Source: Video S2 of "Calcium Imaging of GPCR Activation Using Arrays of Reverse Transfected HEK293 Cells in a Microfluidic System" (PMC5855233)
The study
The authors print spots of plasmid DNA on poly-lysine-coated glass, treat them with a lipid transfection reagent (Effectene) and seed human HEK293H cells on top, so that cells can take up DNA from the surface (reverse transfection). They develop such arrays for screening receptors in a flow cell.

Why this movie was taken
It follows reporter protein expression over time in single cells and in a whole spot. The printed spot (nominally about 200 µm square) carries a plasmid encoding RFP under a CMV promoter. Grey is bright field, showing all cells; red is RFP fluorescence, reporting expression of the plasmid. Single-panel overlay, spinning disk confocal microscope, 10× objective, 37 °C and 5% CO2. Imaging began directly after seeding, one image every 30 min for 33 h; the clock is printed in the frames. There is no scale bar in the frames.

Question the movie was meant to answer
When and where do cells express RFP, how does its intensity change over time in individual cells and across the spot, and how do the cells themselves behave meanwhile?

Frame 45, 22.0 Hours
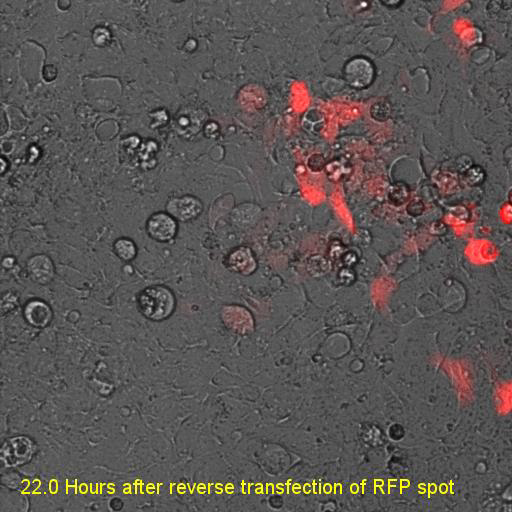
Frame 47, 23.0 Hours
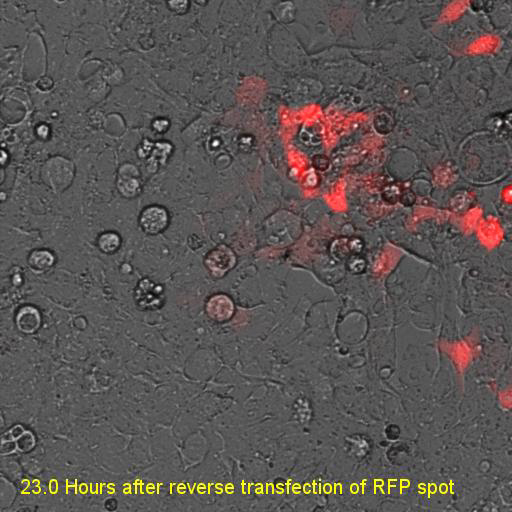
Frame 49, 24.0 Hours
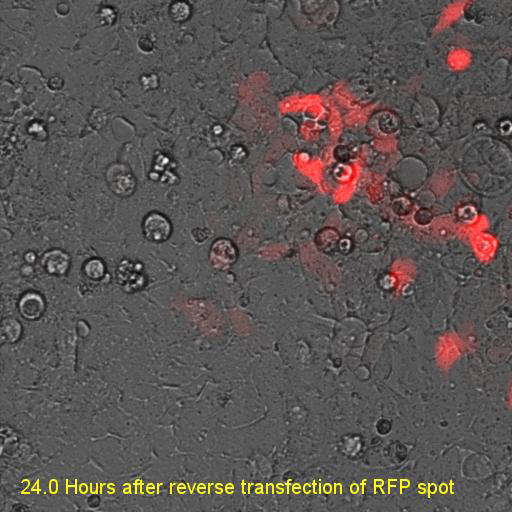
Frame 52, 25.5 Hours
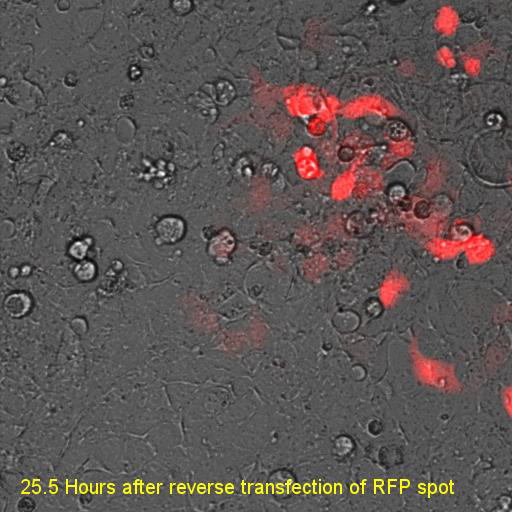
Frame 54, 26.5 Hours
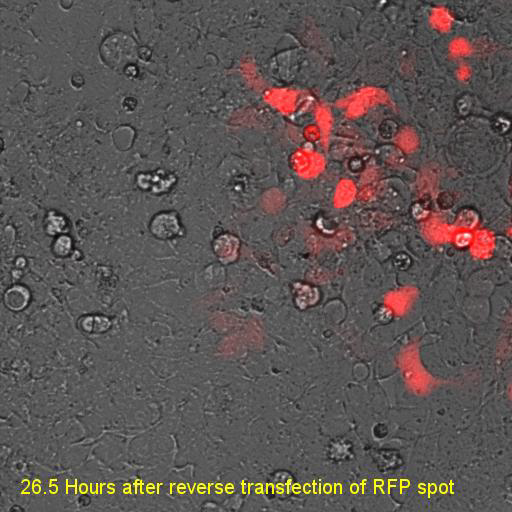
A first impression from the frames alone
Clearest divisions are in dim expressers, while bright ones mostly reshape without a clear round-and-split sequence. The best candidates for division (22.5, 23.5, 27.5 and 33.0 h) are all faint cells that round smoothly and open into two equal lobes. Bright cells contract, stretch, meet and separate over the same hours, with only ambiguous splits. Heavy plasmid or lipid load can slow or arrest the cycle, so dose may trade division for output. Alternatively, division dilutes plasmid and RFP and so makes dividing lineages dim. These predict opposite time orders.

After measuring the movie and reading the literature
Bright transfected cells also round and split
Only two of four proposed divisions of faintly red cells look convincing, and one bright cell also rounds and splits into two equal halves (which then rejoin), so this one movie does not show that faint cells divide more than bright ones.

The first reader saw divisions only in faint cells and asked whether strong expression costs a cell its ability to divide, or whether division makes lineages faint. Neither can be tested properly here: there is no chromatin marker, no unsaturated red and no second movie. What can be tested is whether the contrast is there.

Two of the four faint examples are plausible. The 22.5 h cell is round for several frames and then two-lobed; the 33.0 h cell becomes bilobed, but in the last frame and by eye only. The 23.5 h cell rounds clearly, but its neighbour was already there and its lobes return to one mass. At 27.5 h nothing rounds, the patches were already separate, and small red bodies, probably debris, follow.

The statement about bright cells fails in one cell. An isolated bright cell at the upper right is smooth and round at 24.0 h, refractile at 24.5 h, lobed at 25.0 h and two equal bodies at 25.5 h, together carrying about the red of the original (31.8k plus 33.9k, against 62.5k), although the total dips to 51k between. An automatic search with one rule for all cells finds this split at five of five thresholds, the 22.5 h event at two, and the other three faint events at none. The halves are weakly linked at 26.0 h, unequal at 26.5 h and one body from 27.0 h. It may be a failed division or a transient two-lobed shape.

Rates cannot settle the matter. I first assumed faint cells were far more numerous; counting red peaks showed roughly equal numbers, about 20 faint and 18 bright per frame, so I withdraw that. Two faint events against one bright gives Fisher p = 1.0. If the bright split is not a division, none in 18 has a probability of 0.05-0.15 at the faint rate: suggestive at most, since bright cells are clipped and clumped, and a division can be visible in a single frame. A dose effect is therefore not excluded.

Dilution fails for the two plausible faint events: the cells were faint before rounding and their summed red did not fall, though it spread over a larger area.

The paper names division only as a cause of fluctuating counts and links final brightness to early onset. Published live imaging places plasmid expression after mitosis; single-cell RNA work links high plasmid expression to cell-cycle changes, with AAV genes present; failed separation of Hek293 daughters is known. None of the papers I opened tests brightness against later division.

Conclusion: the contrast is not established. One bright cell that splits and rejoins is worth a glance.

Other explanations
1. Heavy plasmid or lipid dose slows or arrests the cycle. For: 2 of 2 well-isolated bright cells followed do not split; a deficit is possible if the bright split is not mitotic (0 of 18, probability 0.05-0.15 at the dim rate). PMC12586574 suggests possible M-phase arrest in high-plasmid HEK lineages, but with AAV genes present. Against: the bright cell that splits into equal halves. No dose was measured. About 25%; not excluded.

2. Division dilutes plasmid and makes lineages dim. Against, for the 2 plausible dim events: both cells were dim before rounding and summed red did not fall (26.4k to 27.0k; 25.4k to 26.5k). Mean red per pixel does fall as the cells flatten (39 to 29; 44 to 40), which is spreading or sharing, not loss. Divisions before expression cannot be judged. About 5%.

3. Dim cells start expression later, with timing set by a recent mitosis (PMC8776997, PMC11969153; source Fig. 2C). Explains dimness but does not predict more later divisions. About 10%.

For the bright event alone: a non-mitotic two-lobed shape change. For: it rejoins; a weak link at frame 53 and unequal red at frame 54 suggest the halves stayed connected. Against: smooth round-up, refractility, equal halves. About 40%.

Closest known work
PMC5855233 (source, opened): same movie; division only as a source of count fluctuation.

PMC12586574 (passages opened), nearest for the dose idea: single-cell RNA-seq of plasmid-transfected HEK293T; high plasmid expression goes with S phase, and possible M-phase arrest late in a suspension lineage. Differs: AAV genes, no live division.

PMC8776997 (passages opened): HeLa/U2OS; plasmid RFP appears only after mitosis (594 cells, median 150 min), usually comparable in both daughters. Differs: division before expression, not after.

PMC11969153 (passages opened): CHO and HEK; lipofected cells divide, then both daughters express. No test of brightness against later division.

PMC5438690 (passages opened), nearest for the split-and-rejoin event: Hek293 daughters fail to separate and give binucleate cells, more in spheroids (28.2% at the surface) than in 2D. Not linked to transfection.

PMC6021368 (passages opened): binucleate cells after transfection of specific cytokinesis-disrupting constructs, not a neutral reporter.

Left as new: only the single unproven bright split that rejoins.

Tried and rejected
My own claim that dim cells outnumber bright four to one: contradicted by a check and withdrawn. Dilution at the two plausible dim divisions: summed red is flat. The 27.5 h candidate: lobes already there, red fragments after. The body beside the 23.5 h cell as a daughter: present before. A second bright split near (370,110): no clean round-up, clumped. Bright round bodies near (480,245) and (450,235): no resolvable split. Repeated frames or background shifts over frames 44-67: none by frame difference and background level. Searches for a direct test of brightness against later division found none.

